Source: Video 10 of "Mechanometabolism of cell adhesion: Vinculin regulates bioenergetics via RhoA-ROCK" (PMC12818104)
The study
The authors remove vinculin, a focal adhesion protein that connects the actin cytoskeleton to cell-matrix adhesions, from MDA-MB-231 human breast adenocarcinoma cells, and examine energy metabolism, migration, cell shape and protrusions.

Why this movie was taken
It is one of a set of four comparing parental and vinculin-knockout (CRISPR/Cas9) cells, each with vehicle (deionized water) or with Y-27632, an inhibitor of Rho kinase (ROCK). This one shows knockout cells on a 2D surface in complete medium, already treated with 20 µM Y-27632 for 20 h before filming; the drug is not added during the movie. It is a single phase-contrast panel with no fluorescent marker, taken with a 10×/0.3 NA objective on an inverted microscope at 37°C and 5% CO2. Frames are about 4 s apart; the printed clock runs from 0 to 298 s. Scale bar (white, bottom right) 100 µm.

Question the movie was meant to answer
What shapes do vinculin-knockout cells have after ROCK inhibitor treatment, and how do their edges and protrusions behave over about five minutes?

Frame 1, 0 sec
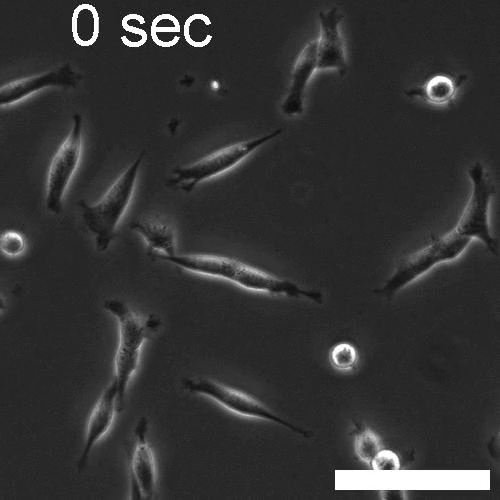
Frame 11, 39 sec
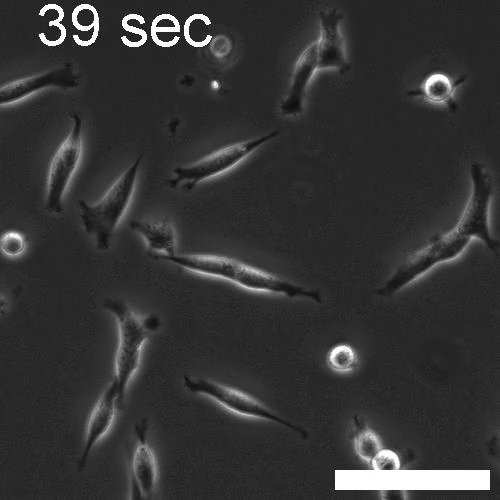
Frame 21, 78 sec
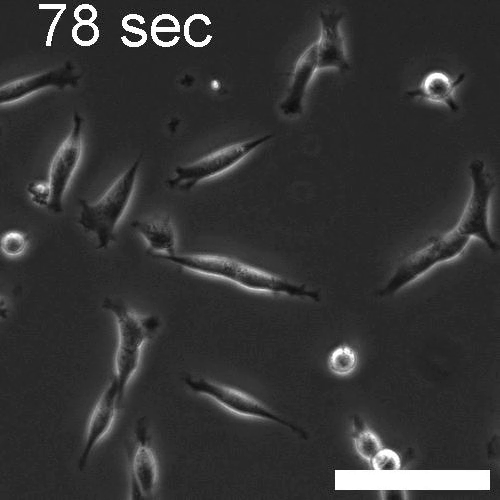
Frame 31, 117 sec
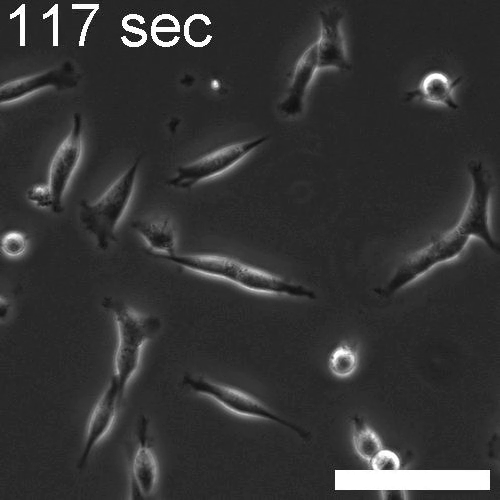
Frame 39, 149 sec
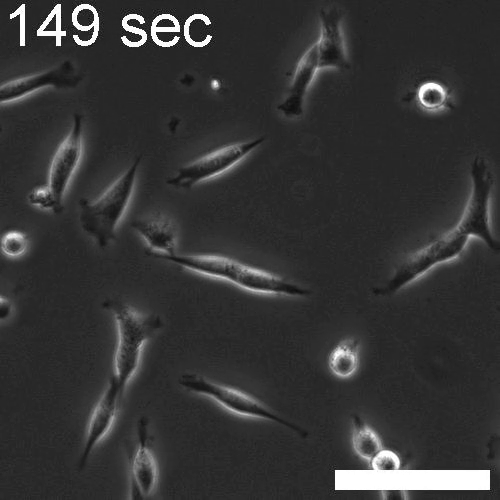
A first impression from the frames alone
The round cell body creeps toward one process, then moves back past its start when that process gives way. My notes recorded the shift at release but not what came before it. In the close-ups the body edges roughly 2-3 µm toward its upper process from 0 to about 80-100 s. It reverses from about 117 s, jumps between about 125 and 133 s, and ends well beyond its starting point, away from the shortened process. Such a load-and-fail sequence would mean that process carried tension before release, although ROCK is inhibited and vinculin is absent. The body follows the pull on its anchors like a bead on strings, which would make this cell a natural force gauge for residual contractility. Random rolling, a change of focus or fluid drag are alternatives.

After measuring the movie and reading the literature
Round cell drifts sideways, then jumps when process shortens
One rounded cancer cell held by thin processes drifted about 3 µm, not toward the process that later gave way, and then jumped about 2.5 µm in one 4-second frame as that process retracted; no force was measured.

This is one cell and one event. No force was measured, and the tests that would establish tension could not be run.

In a field of vinculin-knockout cells treated with ROCK inhibitor, a round cell sits on thin dark processes. The first reader saw its body creep toward an upper process, reverse, and jump when that process failed, and read this as contractile loading followed by failure.

The movement is real. A circle fitted in every frame, supported by the dark core and outer edges, gives a net shift of 3.3 µm by frame 27, reversal at frames 27-28, a 2.57 µm step between frames 34 and 35, and decaying movement. Static objects moved far less, and another round cell moved in the opposite direction at the same times, so stage drift and flow are unlikely.

The direction does not fit the claim. Projection on the process that later failed was -0.5 µm, and distance to its tip rose slightly. The body instead moved opposite to a third process, missed in the first reading, that grew out at lower right. I favour displacement away from that protrusion, but only at about 40%. A third of the creep came before the process was clear. Two other round cells are at times displaced away from a protrusion, but in neither is the order of events secure. A combined pull by the left and upper-right processes would point in a similar direction. Tilting, seen as an opening halo, may add to the shift.

Other loosely held cells weaken any special meaning. Besides the target, a mid-field cell and one knockout cell without drug went out and back, and a parental cell with drug drifted 3.9 µm steadily; two further round cells here barely moved. This meets part of the reader's own refutation test.

The jump is better supported. The upper-right process thinned from frame 20, shortened, and collapsed in the same interval, as expected if it carried some tension. Against this, the reversal began about six frames earlier, other processes were thinning, the direction was 44 degrees off direct recoil, and the body moved another 4.5 µm after frame 40. Withdrawal without elastic release remains a serious rival. Nothing identifies myosin, and the cell is not a force gauge.

The paper shows this field as a still in Fig. 3C and discusses blebbing and spreading. Snapping of branched cells after an arm loses grip is published, as is breakage of fibres anchoring round cells. What remains is one example in a new setting. Testing it needs many round cells scored for displacement against each new or lost process, with traction measurements.

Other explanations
R1. Active contractile loading along the process that later fails (first reader): process did not shorten, projection slightly negative. About 7% for the creep. The 0.8 µm lengthening leaves room for slight passive stretching of that process, so it may still have gained some tension.

R2. Combined pull of left plus upper-right processes (bead on strings): ~107 degrees predicted, 127 observed; not excluded. About 30%. Must explain why the new lower-right process does not pull too.

R3. Undirected drift or rolling of loosely held round cells: mid-field, KO vehicle and parental + Y-27632 cells move 3-6 µm without this sequence. About 15%.

R4. Focus change or halo distortion: halo opens at lower right during frames 11-27, fitted radius 13.3 to 12.7 px, so some tilt is present. Core also moves (-2.8, -3.4 px). About 5% alone.

R5. Stage drift or flow: the mid-field cell moved down while the target moved up, then the reverse; debris moved far less. Under 3%.

R6. Jump as active withdrawal plus loss of body adhesion, without elastic release: fits thinning from frame 20 and reversal at 27-28. About 35% for the jump.

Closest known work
Nearest: PMC12757058 (opened, passages): competing arms of branched macrophages and endothelial cells, modelled with springs and slip bonds; the cell snaps shorter after losing grip. Same: loss of one arm, then an abrupt shift. Differs: patterned networks, well-spread cells, no ROCK inhibitor or vinculin loss. What is left as new: one example in a round, ROCK-inhibited, vinculin-null cell on an unpatterned surface.

PMC7614879 (opened, passages): fibres anchoring round mitotic cells break under high contractility, with more spindle movement; a ROCK inhibitor prevents breaking. Differs: mitosis, Ras-activated MCF10A; here a process fails despite the drug.

PMC10165398 (opened, passages): adhesions of retraction fibres slip as Accutase-treated HeLa cells round; ROCK inhibition impairs rounding. Differs: no body tracking around single fibres in the passages read.

PMC11062138 (opened, passages): review of 1D migration including MDA-MB-231, with springs and stick-slip. It cites Hennig et al. 2020, not found by search and not opened.

PMC4559901 (opened, passages): ROCK and MLCK control central and peripheral stress fibres respectively; only makes residual contractility plausible.

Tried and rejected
Thresholded-blob centroid: biased; replaced by circle fit.
First control fits in the main movie used wrong coordinates; repeated.
Four of six KO vehicle fits are not used: three had lost frames, a large radius change or very large step scatter. The fourth, a cell with irregular outline, moved 10.1 µm net with steps up to 1.70 µm, so single-frame steps approaching the jump may occur without drug. A fifth was followed only as far as its track held, leaving one clean KO vehicle track. Both parental vehicle fits failed.
The 2.16 µm step of the mid-field cell at frame 53 is not visible as a jump in sampled images; taken as fit error, not proven frame by frame.
Tip tracking of the upper-right process failed after frame 30; replaced by a line kymograph, which also responds to the process swinging off the line.

